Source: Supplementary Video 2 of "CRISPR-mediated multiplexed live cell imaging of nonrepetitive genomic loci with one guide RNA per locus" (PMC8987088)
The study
The authors develop Casilio, a CRISPR imaging method in which dCas9 and a guide RNA carrying many PUF-binding sites recruit fluorescent proteins to a chosen DNA site. They use it to follow pairs of genomic sites in live human cells, with or without the cohesin subunit RAD21.

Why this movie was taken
It is the untreated (no auxin, RAD21 present) condition in HCT116/RAD21-mAID cells, whose RAD21 can be degraded by adding auxin. Green (Clover) marks the IER5L promoter; red (iRFP670) marks the IER5L super-enhancer, roughly 500 kb away on the same chromosome. Top row, left to right: green, red, merge (scale bar 5 µm), then enlargements of the blue-boxed and orange-boxed pairs (scale bars 1 µm), with the distance printed below. Bottom: graph of pairwise distance (µm) against time (min), line colours matching the boxes. Images are deconvolved confocal maximum projections, with display levels set to hide background nuclear fluorescence; the nuclear outline is not drawn. One frame every 15 s, 0 to 10 min.

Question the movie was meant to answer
How are the two labelled sites of each pair positioned relative to each other over time in untreated cells?

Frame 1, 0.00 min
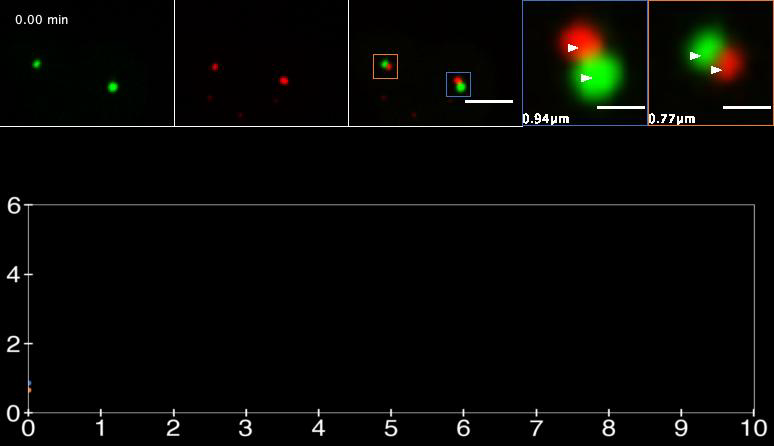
In this living HCT116 nucleus, two copies of the IER5L region are held folded, each keeping its promoter close to a super-enhancer about 500 kb away on the same chromosome. dCas9 and a guide RNA mark each site by recruiting many PUF-fused fluorophores, Clover at the promoter and iRFP670 at the super-enhancer. The two promoter-enhancer pairs lie roughly 8 µm apart and are probably the two homologous alleles, since HCT116 cells are near-diploid. A few faint iRFP670 specks have no Clover partner and are probably background or off-target signal.

At time zero the sites are 0.94 µm apart in one pair and 0.77 µm in the other. Stretched out, 500 kb of naked DNA would span about 170 µm, so the intervening chromatin is strongly compacted. The foci overlap at their edges, but their centres are resolved, so neither pair shows direct contact.

From other work, cohesin, which contains RAD21, extrudes chromatin loops, often until CTCF stops it, while thermal motion constantly jostles the fibre. Here RAD21 is intact, so the movie sets a baseline: does each pair stay close, or does it drift apart and return? One time point cannot tell a stable loop from a passing conformation.

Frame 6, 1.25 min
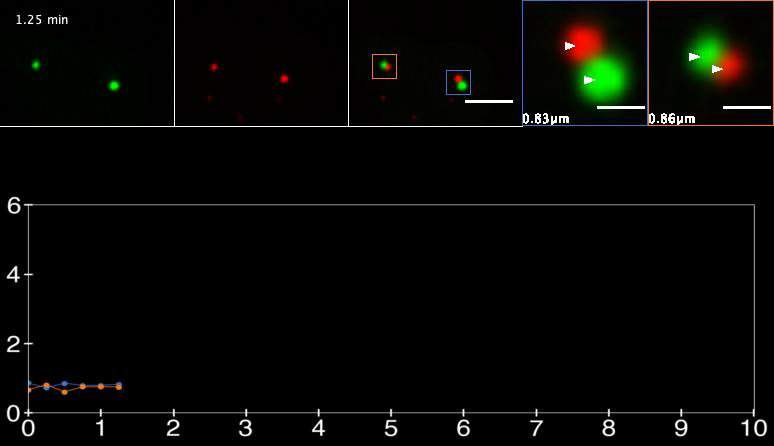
Both alleles hold their promoter and super-enhancer in a compact arrangement that jitters without opening or closing. The blue-boxed pair ranges between 0.75 and 0.94 µm and ends at 0.83 µm; the orange-boxed pair ranges between 0.71 and 0.92 µm and ends at 0.86 µm. The largest changes, about 0.2 µm in 15 s, reverse by the next measurement, so they are not lasting unfolding or contact. In the first two steps one pair shortens while the other lengthens, then both reverse, so a whole-nucleus shift is an unlikely cause.

The early swings of the blue-boxed pair barely show in projection, where its foci instead draw steadily apart from about 0.7 to 0.8 µm. The printed distances therefore probably include depth, the least certain axis, so thermal jostling and localization error both remain likely. The orange-boxed pair's swings do show partly in projection.

Each super-enhancer also stays on the same side of its promoter, so nothing here points to large-scale reorganization of the chromatin between them. This fits a tethered, viscoelastic fibre. Cohesin may help keep it compact, but ordinary polymer connectivity could look the same over 75 s.

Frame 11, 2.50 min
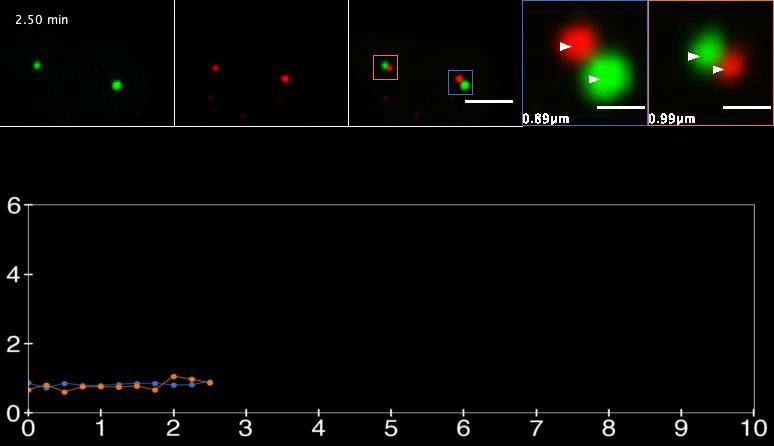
The orange-boxed allele appears to loosen briefly and then partly recompact, while the other allele hardly changes. Its printed distance dips to 0.74 µm at 1.75 min, jumps to 1.18 µm by 2.00 min, then shortens to 1.09 and 0.99 µm. The other stays between 0.82 and 0.90 µm. The change therefore belongs to one allele, or to how that one pair was measured.

In the projection, the orange-boxed foci do not move apart: their spacing stays at 0.5–0.6 µm, slightly less during the jump than before it, and their orientation hardly changes. Essentially all of the jump is therefore along the optical axis. Axial position is measured least precisely, so the jump may be error, although three successive raised values make a single bad measurement less likely.

If the excursion is real, a thermally driven stretch relaxing in a tethered fibre would explain it. Cohesin releasing or re-extruding a loop is possible, but RAD21 itself is not visible here.

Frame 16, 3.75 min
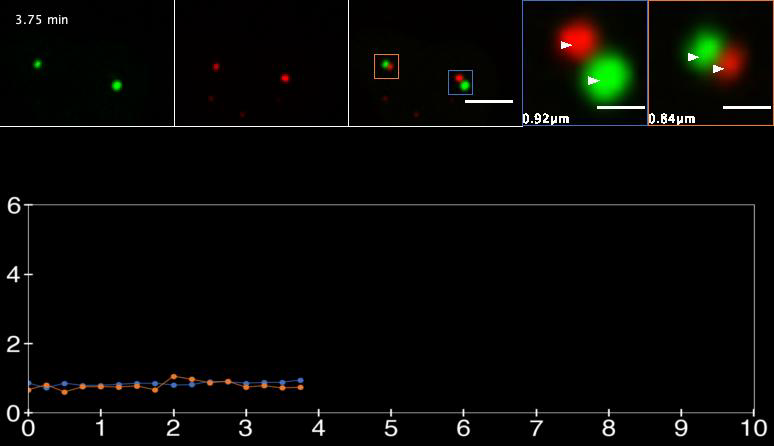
The orange-boxed allele, which had seemed to loosen, returns to its usual spacing, so any stretch was transient and did not become an open conformation. Its promoter and super-enhancer read 0.99 and 1.03 µm, drop to 0.83 µm at 3.00 min, then stay between 0.81 and 0.88 µm. The excursion therefore lasted about a minute. The pair's projected spacing again barely changes, which supports my view that the change was largely along the optical axis, where error is greatest. The graph plots this pair about 0.1 µm below its printed labels, so its trend is more secure than its absolute distance.

The blue-boxed allele creeps from 0.83 to 0.92 µm. This change lies in the image plane, where the two foci visibly separate, so it is better supported than the orange-boxed jump, although it is small and no evidence of unfolding. Return to a preferred spacing is what a tethered chromatin fibre should do after a thermal stretch. Cohesin loops may help set that spacing, but this untreated cell alone cannot separate their contribution from ordinary polymer elasticity.

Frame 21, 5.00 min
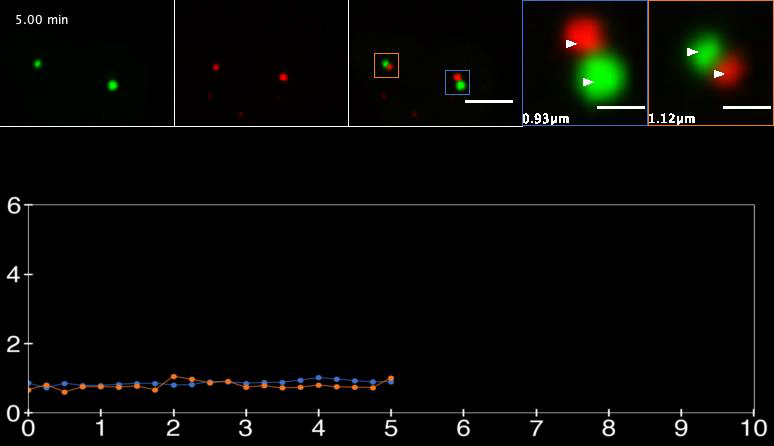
Both alleles keep their promoter and super-enhancer near 1 µm apart, but each pair turns as its chromatin fluctuates. The blue-boxed pair stretches from 0.92 to 1.00 µm by 4.00 min, then eases to 0.91–0.95 µm, a slow swell that also shows in projection and fits elastic return. Its promoter shifts towards the other allele more than its super-enhancer does, tilting the pair by roughly 15°. The orange-boxed pair also tilts, yet the line joining the two alleles hardly rotates, so rotation of the whole nucleus in the image plane cannot explain this. The flanking chromatin probably moves locally.

The orange-boxed pair touches 0.91 µm, settles to 0.81 µm, then jumps to 1.12 µm in the final 15 s. Its foci do not widen in projection; they draw slightly together, from about 0.64 to 0.58 µm. The marker for its promoter also sits over 0.1 µm off its usual place on the Clover focus at that moment, so the tracked position is doubtful. This resembles the 2 min excursion, but one raised point cannot distinguish another transient stretch, a cohesin-loop change or localization error, and error is now the stronger candidate.

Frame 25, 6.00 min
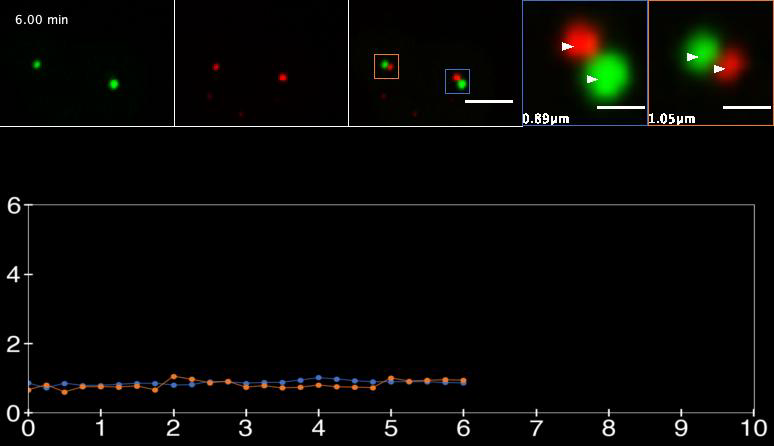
The orange-boxed allele now reads as a modestly looser conformation. Its promoter and super-enhancer ease from 1.12 to 1.04 µm, then stay at 1.05–1.07 µm instead of relaxing steadily as they did after 2 min. Five successive raised values make one bad measurement unlikely, and from 5.50 min the promoter marker is back on its usual place on the Clover focus. However, the foci stay only 0.5–0.6 µm apart in projection, as they were before, so any lasting extension lies in depth. The blue-boxed pair is a weak control for a depth error shared by both alleles, because it lies mostly in the image plane.

The blue-boxed allele stays compact, at 0.87–0.90 µm. In the last step its promoter swings roughly 10° about the super-enhancer, away from the other allele, at nearly constant distance, partly reversing its earlier tilt.

Chromatin may linger among several compact folds. A slower polymer relaxation or a change in cohesin loops could prolong this one, but neither is visible here.

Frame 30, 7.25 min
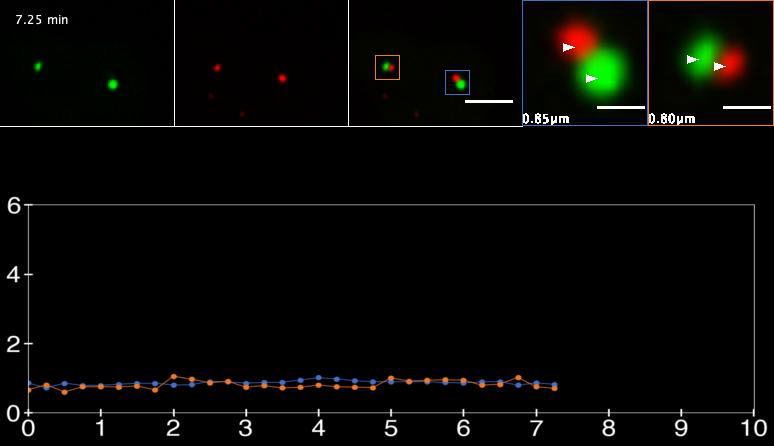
The orange-boxed allele returns to its compact baseline, so its looser spell, if real, was another transient stretch. The distance from promoter to super-enhancer falls from 1.05 to 0.90 µm within 15 s and then reads 0.93 µm. It spikes to 1.14 µm at 6.75 min, then drops to 0.85 and 0.80 µm. The raised spell thus lasted about a minute, like the one after 2 min, which weakens my suggestion at 6.00 min that the chromatin lingers in distinct folds.

The spike is a single point. The foci stay about 0.6 µm apart in projection, and the promoter marker again sits over 0.1 µm off its usual place on the Clover focus, as it did at 5.00 min. A localization error is therefore more likely than a fast polymer fluctuation, though the latter is not excluded. The blue-boxed pair dips to 0.82 µm at that moment, a shortening also seen in projection, then reads 0.92 and 0.85 µm, within its usual jitter.

Repeated return to roughly 0.8–0.9 µm fits an elastic tether. Cohesin may help set that length, but neither allele shows lasting opening or contact.

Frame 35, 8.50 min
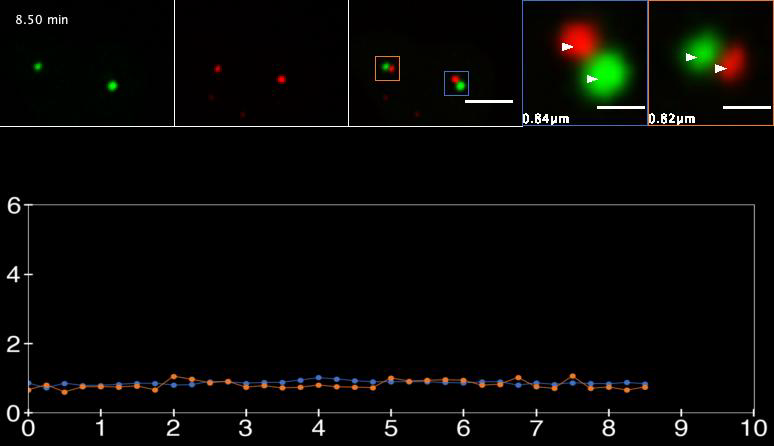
Both alleles keep their compact fold, and the orange-boxed one shows another very brief excursion. Its printed promoter-enhancer distance jumps from 0.80 to 1.17 µm at 7.50 min, then is back at 0.78 µm within 15 s and stays between 0.73 and 0.83 µm. The blue-boxed allele holds at 0.84–0.88 µm throughout, so nothing acts on both alleles together.

The foci separate in projection by only about 0.06 µm during the jump, and they keep that spacing after the printed value has fallen back, so they do not follow the excursion. The promoter marker is once more displaced from its usual place on the Clover focus by over 0.1 µm. This allele has now risen to a similar 1.1–1.2 µm four times, twice as a lone point. A real stretch could relax that fast, but a position estimate hopping within a blurred focus or between neighbouring optical sections would give such repeated steps too, which makes me trust the earlier minute-long stretches less.

The smaller in-plane motion is steadier: the pair turns by several degrees at nearly constant spacing, consistent with tethered chromatin moving locally. Cohesin's share cannot be judged from this untreated cell alone.

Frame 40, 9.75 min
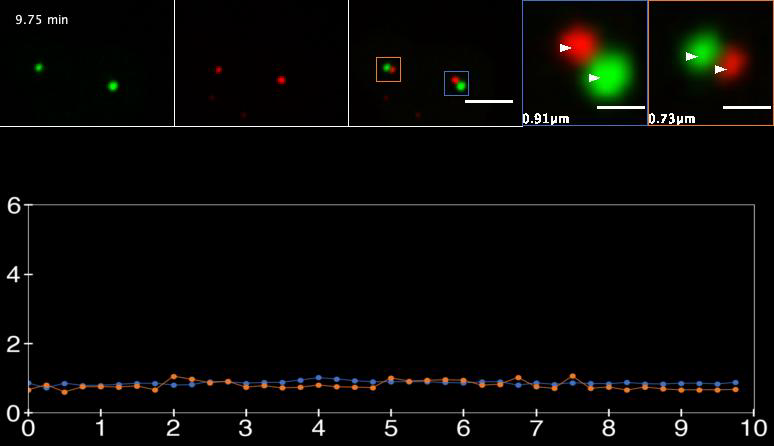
Both alleles settle into their quietest spell so far, each holding its promoter and super-enhancer in the usual compact fold. The orange-boxed pair eases from 0.82 to 0.70 µm by 9.00 min and stays at 0.70–0.73 µm, the low end of its range, with no further jump. The blue-boxed pair holds at 0.84–0.86 µm and ends at 0.91 µm, a single step within its normal jitter.

The orange-boxed pair's projected spacing, about 0.65–0.7 µm, now accounts for nearly all of its printed distance, so its resting fold lies almost in the image plane. Its values scatter by only a few hundredths of a micrometre, so its earlier jumps exceed ordinary frame-to-frame noise. Occasional depth misassignment could still explain them.

Over almost ten minutes, neither allele opens lastingly or closes to contact. That fits a tethered, cohesin-competent domain, but whether RAD21 maintains this proximity needs the auxin-treated comparison.

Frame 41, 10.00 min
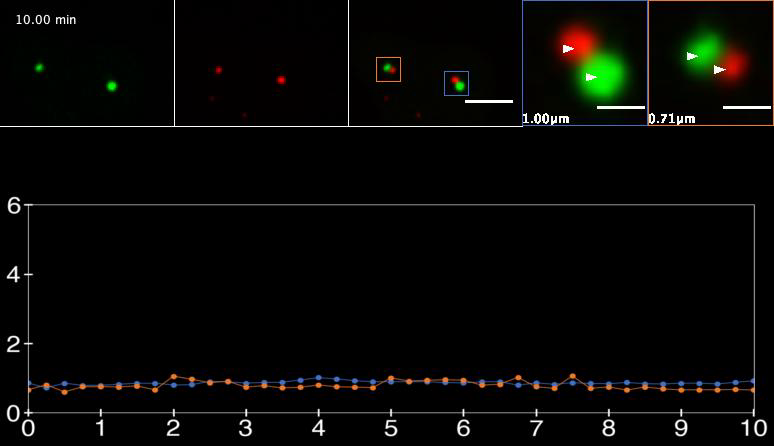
Both alleles end the ten minutes as they began, with the promoter held within about 1 µm of its super-enhancer. The blue-boxed pair rises from 0.91 to 1.00 µm, matching its 4 min maximum, but its projected spacing shortens from about 0.9 to 0.8 µm as the promoter swings towards the super-enhancer and the pair turns by about 5°. If the printed value is right, this allele is tipping out of the image plane, where I had placed it at 6.00 min. The graph shows a smaller rise than the label, and as the final point it has no follow-up, so axial error is equally plausible.

The orange-boxed pair stays quiet at 0.71 µm, so the two alleles still fluctuate independently.

Across the movie, printed distances stay within roughly 0.7–1.2 µm, and every completed excursion reverses. That suggests an elastic chromatin tether that restrains separation without requiring contact. RAD21's contribution remains untested here.

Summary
In this untreated HCT116 nucleus, two copies of the IER5L region, probably homologous alleles, keep the promoter near a super-enhancer about 500 kb away. Chromatin packs that stretch so tightly that printed separations stay between about 0.7 and 1.2 µm for ten minutes, against roughly 170 µm for naked, extended DNA.

The blue-boxed allele stays steadier, at about 0.75–1.00 µm. Its slow swell to 1.00 µm near 4 min, followed by easing, also shows in the image plane, so it is the best-supported real stretch. The orange-boxed allele's printed distance rises to 1.0–1.2 µm from about 2 to 2.75 min and again from 5 to 6 min, then in single-frame jumps at 6.75 and 7.5 min. Each time it returns, and it rests near 0.7 µm from 9 min. Its foci do not separate to match these rises in projection, and at three of the four peaks (5, 6.75 and 7.5 min) the promoter marker is displaced on the Clover focus, so depth or tracking error may account for much of them.

Recovery after displacement fits thermal motion of an elastic, connected fibre. From other work, cohesin extrudes loops that compact such domains, but RAD21 and loops are not visible here.

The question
The movie answers it clearly for this cell: each promoter and super-enhancer stay close but resolved, averaging about 0.88 µm without lasting separation or sustained contact. The frames at 0.00 min (0.94 and 0.77 µm), 6.00 min (0.89 and 1.05 µm) and 10.00 min (1.00 and 0.71 µm) show this, as do the two nearly flat graph traces. Exact distances are less certain: the graph plots the orange-boxed pair about 0.1 µm below its labels, though it mostly matches the blue-boxed pair to within a few hundredths. In the study's matching auxin-treated movie, the same two sites lie about 2.1–3.0 µm apart from the first frame to the last. That contrast supports a role for RAD21 in keeping them close, but it compares two pairs in one nucleus with two in another, and the separation itself was not filmed. Ten minutes at 15 s intervals could also miss contacts: at other TAD anchors in HCT116 cells, ends come together about once per hour for 6–19 min (PMC12695666).

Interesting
First, the two alleles fluctuate independently, and the orange-boxed one varies more in printed distance. Local chromatin state, transcription or loop status could differ between them. I am fairly sure of the independence but unsure that the orange-boxed allele is truly more mobile, because depth or tracking error may explain its jumps. Faster three-dimensional imaging with fiducial beads and a nascent-RNA reporter could test it.

Second, each pair largely keeps its orientation (compare 0.00 and 10.00 min), wandering within a range of about 25–35° and ending within roughly 10° of its start. The surrounding chromatin or a nuclear anchor may restrict rotation. I am confident of the persistence in projection, but not of the mechanism. Tracking orientation relative to nuclear landmarks, with and without RAD21, would help.

Third, the blue-boxed allele carries almost twice the signal at both sites, Clover at the promoter and iRFP670 at the super-enhancer. A cause shared by both sites, such as unresolved replicated sisters or a better depth in the imaged volume, explains this more simply than extra target repeats at one site. I am sure of the difference in signal only, and display clipping may hide its true size. A replication marker and full z-stacks could separate these explanations.

